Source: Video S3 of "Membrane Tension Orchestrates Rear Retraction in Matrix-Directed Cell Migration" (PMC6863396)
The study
The authors study how cells move through three-dimensional matrix, and in particular how the back of the cell is brought forward. They use cell-derived matrix (CDM): fibrillar matrix laid down by cultured fibroblasts, which are then removed so that other cells can be seeded into it.

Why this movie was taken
It compares cell types in the same kind of matrix. Six separate transmitted-light (brightfield) recordings, with no fluorescent marker, are shown in a grid of two columns and three rows. Top: A2780 human ovarian cancer cell (left), H1299 human lung cancer cell (right). Middle: mouse embryonic fibroblasts (MEF). Bottom: telomerase-immortalised fibroblasts (TIF; listed as rat). In the two fibroblast rows the authors' labels are "typ." (typical, left) and "fast" (right). No drug or knockdown is mentioned. Each panel is meant to show one representative cell; others may be in view. The printed clock runs from 0 to 130 min over 14 frames, about 10 min apart. No scale bar is visible in the frames supplied.

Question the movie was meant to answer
How do the shape and movement of the cells compare among these cell types in 3D matrix?

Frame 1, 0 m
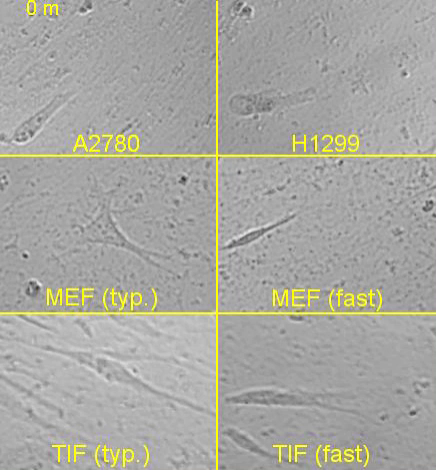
Each cell here is threaded into a fibrous matrix that fibroblasts left behind. In such matrix, cells generally grip fibronectin- and collagen-rich fibres through integrins, extend the front by actin assembly, and must then release adhesions and use actomyosin contraction to bring nucleus and rear forward. The comparison asks whether cell types share one way of solving that last step, and whether shape goes with speed.

At time zero the shapes already differ. The A2780 and H1299 cancer cells are polarised: the thick, granular cell body, which probably holds the nucleus, sits at one blunt end, and a tapering process reaches away from it. The typical MEF is anchored in several directions, with branched processes and a long extension; its smooth, inward-curved edges suggest cortical tension strung between adhesions. The typical TIF is stretched into a very long spindle, its body between two thin extensions, so a long tail may have to be retracted before it can advance. The fast MEF is a compact, slender spindle, and the fast TIF keeps its bulk toward one end with thin processes ahead of it, closer to the cancer cells.

One frame cannot establish direction; my guess is that the blunt ends are rears and the tapering processes lead.

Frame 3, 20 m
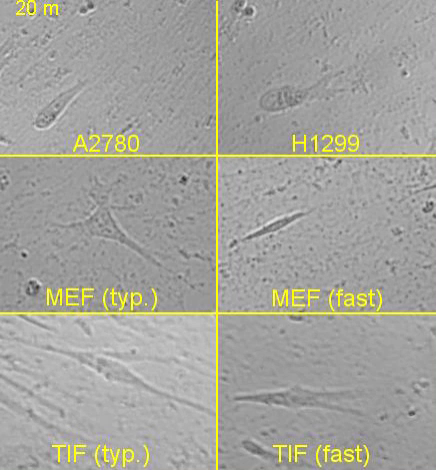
Both cancer cells advance toward their tapering processes, which supports my guess that the blunt ends are rears. The A2780 and H1299 rears move forward steadily and stay rounded with no long tail, so rear adhesions are probably released as fast as the body advances. A2780 shortens, its rear gaining on its tip. H1299 keeps pace front and back while its leading process forks, perhaps testing neighbouring fibres.

The fast MEF also translates, but trails a thin tail. In the fast TIF, the bulk shifts toward a broadening, forked front while the rear narrows and advances less, as if the body is pulled forward before the last rear adhesions let go.

The typical MEF remodels without moving much: its long extension loses a branch and draws back while a thin process grows on the opposite side. Competing anchors probably cancel net traction. The typical TIF barely changes, still stretched between its two ends, so traction or contraction, if present, is not being converted into displacement.

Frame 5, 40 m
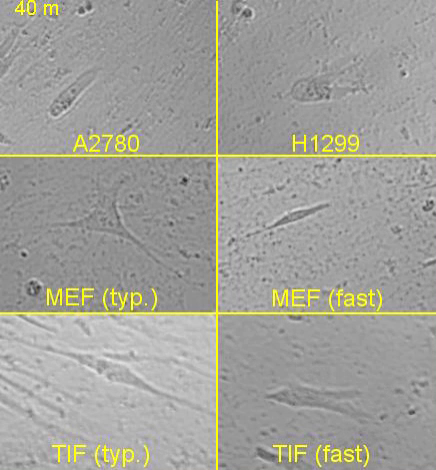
The fast TIF now releases its rear in a stick-slip cycle. The narrow tail hardly moves for the first ten minutes, then shortens abruptly by 40 min into a pointed rear just behind the cell body, while the forked front gains little. This supports my earlier reading that the last rear adhesions were holding it back. Probably tension built up until they gave way, letting actomyosin contraction pull in the tail.

The cancer cells still bring their rears forward without that pause. The H1299 rear advances in roughly equal steps, faster than its forked tips, so the cell shortens. A2780 keeps a fairly constant length while its front broadens.

The fast MEF's body and front advance, but its tail thins and stretches behind, suggesting rear release now lags.

The typical MEF regrows its long extension and reshapes its opposite processes, with little body displacement. The typical TIF's body shifts at most slightly between its long extensions, as expected if both ends still hold.

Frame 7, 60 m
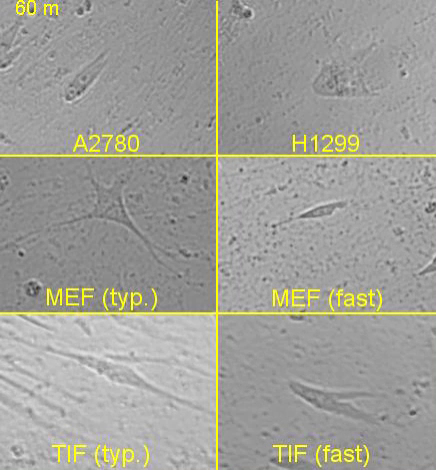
The fast TIF brings its rear up unevenly, as stick-slip predicts: the pointed rear jumps forward and becomes blunt by 50 min, then gains little by 60 min while the cleft between its two front prongs deepens. Rear retraction and front advance thus seem to alternate.

The A2780 cell keeps the two coupled, its rear and tip advancing by similar amounts. The H1299 rear also advances in even steps, but its forked process gives way to a broad, ragged front and the cell becomes triangular, probably by protruding along several fibres at once. Its rear still leaves no tail.

The fast MEF's tail end now gains more ground than its front, so the rear lag I noted at 40 min was temporary; adhesion release is catching up.

The typical MEF quickly lengthens a thin process between 50 and 60 min and puts out others on another side, toward which its body shifts slightly. Its long extension stays anchored. The typical TIF stays stretched between its two extensions, but the front edge of its body creeps forward along the spindle and a thin line beside it darkens, perhaps a second process gaining thickness along a fibre.

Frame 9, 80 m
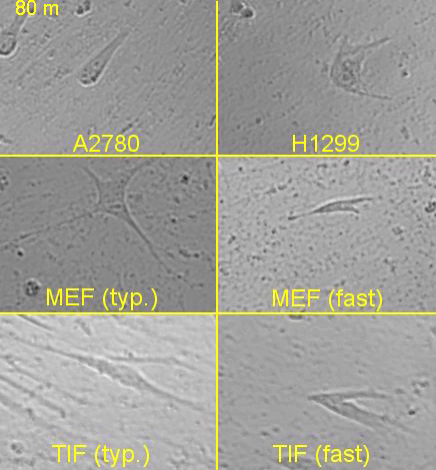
The fast TIF keeps advancing at both ends: its prongs lengthen while its rear narrows to a point and moves forward in two modest steps, the second slightly larger. This is far milder than the pull-in between 30 and 50 min, so rear adhesions may still load a little before failing, but a second full stick-slip cycle is not clear at this sampling.

The A2780 rear advances in even steps with its tip and leaves no tail. H1299 resolves its ragged front into two long arms with an inward-curved edge between them, probably tension strung between fibre-bound tips. Its broad rear still follows steadily without a tail, so splitting the front has not stalled it.

The fast MEF forks too, and its front again outpaces a tail that keeps sliding forward.

The typical MEF extends a process on the side toward which its body shifts, and its long extension loses a branch yet stays anchored. The typical TIF does not leave its place, but the line beside its body is now clearly a thin second arm, so this cell too may be forking, very slowly.

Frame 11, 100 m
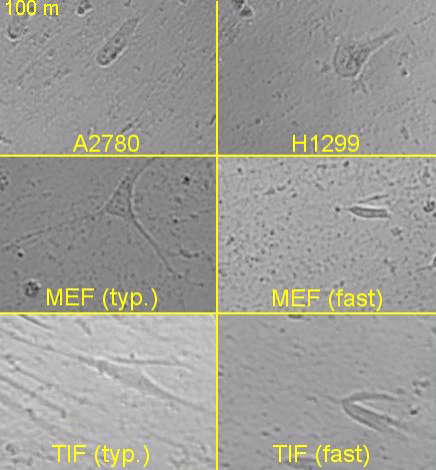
Cells with a split front now commit to one direction and give up the other arm. H1299 pulls in one of its two long arms by 90 min, while the other advances slightly. Its body swings toward the surviving arm, but its rear gains only about a quarter of its earlier ground, so here, unlike at 80 min, resolving the fork costs it progress. The short strands beside the withdrawn arm are probably matrix, since they lay there before the cell arrived. The fast MEF shifts its bulk into one prong; the other thins to a strand set apart from the body by a narrow gap, so the link between them must be very thin or broken. Its tail end, now a small bead, moves up faster than the front, compacting the cell and supporting timely adhesion release.

The fast TIF keeps both prongs, split almost to the rear. Its rear advances evenly and blunts, trailing a faint thread, probably a retraction fibre; stick-slip is therefore not its constant mode.

A2780 still advances rear and tip together, and a blunt-backed neighbour moves the same way. The typical MEF withdraws one process and its body shifts away from that side, consistent with unbalanced traction, but its long extensions stay anchored. The typical TIF's trailing extension fades while its second arm darkens, a slow shift of bulk toward one end.

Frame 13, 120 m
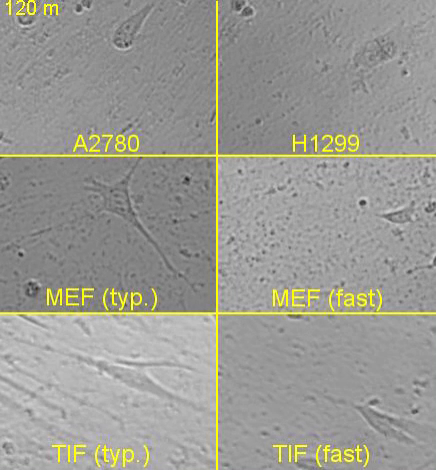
The fast fibroblasts lose their spare front arms in different ways. The fast MEF leaves its strand standing as the body advances; by 120 min a compact round bead lies where the strand was. The cell has probably shed that arm as a fragment, which then rounded up, rather than retracting it. Failed retraction of competing arms can tear dendritic cells apart (PMC7265309). Its tail is fully drawn into a blunt rear by 110 min, tapers to a short point by 120 min, and the front widens. The fast TIF instead shortens one prong while its rear advances by 110 min; by 120 min only a small dark remnant is left beside the cell and the now pointed rear barely moves. The pause fits some remaining rear grip, while the surviving prong broadens and splits.

H1299's rear moves again, so the slowing at 100 min was temporary. Its arm first thins and lengthens, then is hard to see as the body becomes oval and faint, perhaps by flattening or leaving focus. A2780 puts out a faint side protrusion at 110 min and loses it by 120 min without interrupting its advance.

The typical MEF puts out a branched process beside a long extension that fades near the body, but its opposite extension holds and net movement stays small. The typical TIF's second arm is now dark and bowed beside a body that has spread forward, with its rear granules still in place.

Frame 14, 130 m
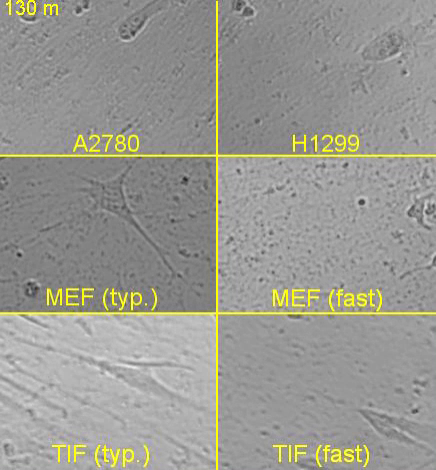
The fast MEF brings its rear forward again: the short point of 120 min is gone and the rear is blunt and compact, while the front spreads sideways around a granular object in its path. The step is long but no longer than those between 90 and 110 min, so this looks like continued fast rear release rather than one sudden recoil. The bead it left behind stays put and round, as a shed fragment without grip or traction would.

The fast TIF is in a slower phase at the back. Its surviving prong lengthens while the pointed rear gains little, stretching the cell as it did before its early tail release; the remnant of its lost prong has almost vanished, so most of that arm was probably taken back.

A2780 slims but brings its blunt rear forward again, still without a tail. H1299 regains a sharp outline and its rear advances, so its faintness at 120 min was probably temporary flattening or focus.

The typical MEF's long extension draws in its far end, yet the body shifts only slightly, consistent with other anchors still holding. The typical TIF has crept rather than stood still: the front edge of its body lies well ahead of where it began and it has a forked front, but its rear granules have hardly moved. Across these examples, sustained movement goes with repeated rear release, continuous or jerky.

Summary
In this fibrous matrix a cell must hold at the front yet release and draw in its rear, probably by integrin adhesion turnover and actomyosin contraction. A2780 kept both in step for 130 min, its rear blunt and tail-less, with only a brief side protrusion (110 min). H1299 also advanced with a broad rear, but forked (20–40 min), stretched two arms (80 min), slowed and turned while withdrawing one (80–100 min), then moved on. The fast MEF trailed a thin tail from 20 min, slid it forward, drew it in by 110 min, and left a front prong behind that became a round bead (100–120 min). The fast TIF pulled in a long, anchored tail abruptly (30–50 min), then moved its rear more evenly (70–110 min) until it lost one prong and its rear paused (110–130 min). The typical MEF remodelled its extensions around a body that drifted about a fifth as far as the A2780 rear. The typical TIF stayed stretched in place at the back, but its body spread slowly forward and a second front arm appeared. Rear release therefore accompanied net movement. Adhesions and forces were not imaged, so the movie does not show what drives it.

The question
The movie answers partly. The cancer cells are short, blunt-backed and persistently motile (0, 40, 80, 130 min). The typical fibroblasts are multipolar (MEF) or a very long spindle (TIF) and make little net progress. The fast fibroblasts are compact or forked, with pointed or tailed rears. If panels share a scale, their rears travel about as far as those of the cancer cells, the fast MEF somewhat farther (0 versus 130 min), so speed does not require a constantly rounded rear. With one representative cell per panel, chosen by the authors and without a scale bar, the movie cannot show how common each behaviour is or give absolute speeds.

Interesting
1. Forked fronts resolve by losing one arm in H1299 (80–100 min), the fast MEF (80–120 min) and the fast TIF (100–120 min), but not in the same way. H1299 retracts its arm and the fast TIF probably takes back most of its own; the fast MEF seems to shed its arm, which rounds up into a bead that stays behind. In dendritic cells, failed retraction of competing arms can break the cell into pieces (PMC7265309). That the bead is the shed arm is likely from its place and timing, since its summed darkness matches the strand's, but a drifting particle cannot be fully excluded. A membrane label with frames every minute, plus RhoA or microtubule imaging, would test it.

2. Rear movement changes pace within one cell: the fast TIF switches between jerky and even advance, and the fast MEF's tail end is held at 20–40 min, then slides, moving about twice as fast after 80 min. Local fibre grip could set the pace. Confidence is moderate at 10-min sampling. Faster imaging of paxillin and labelled fibronectin would help.

3. A neighbour of A2780 and one of the fast TIF travel in broadly similar directions to the main cells. Matrix alignment may guide them, but confidence is low with so few cells. Tracking many cells against imaged fibre orientation, in aligned and random matrix, would test it.

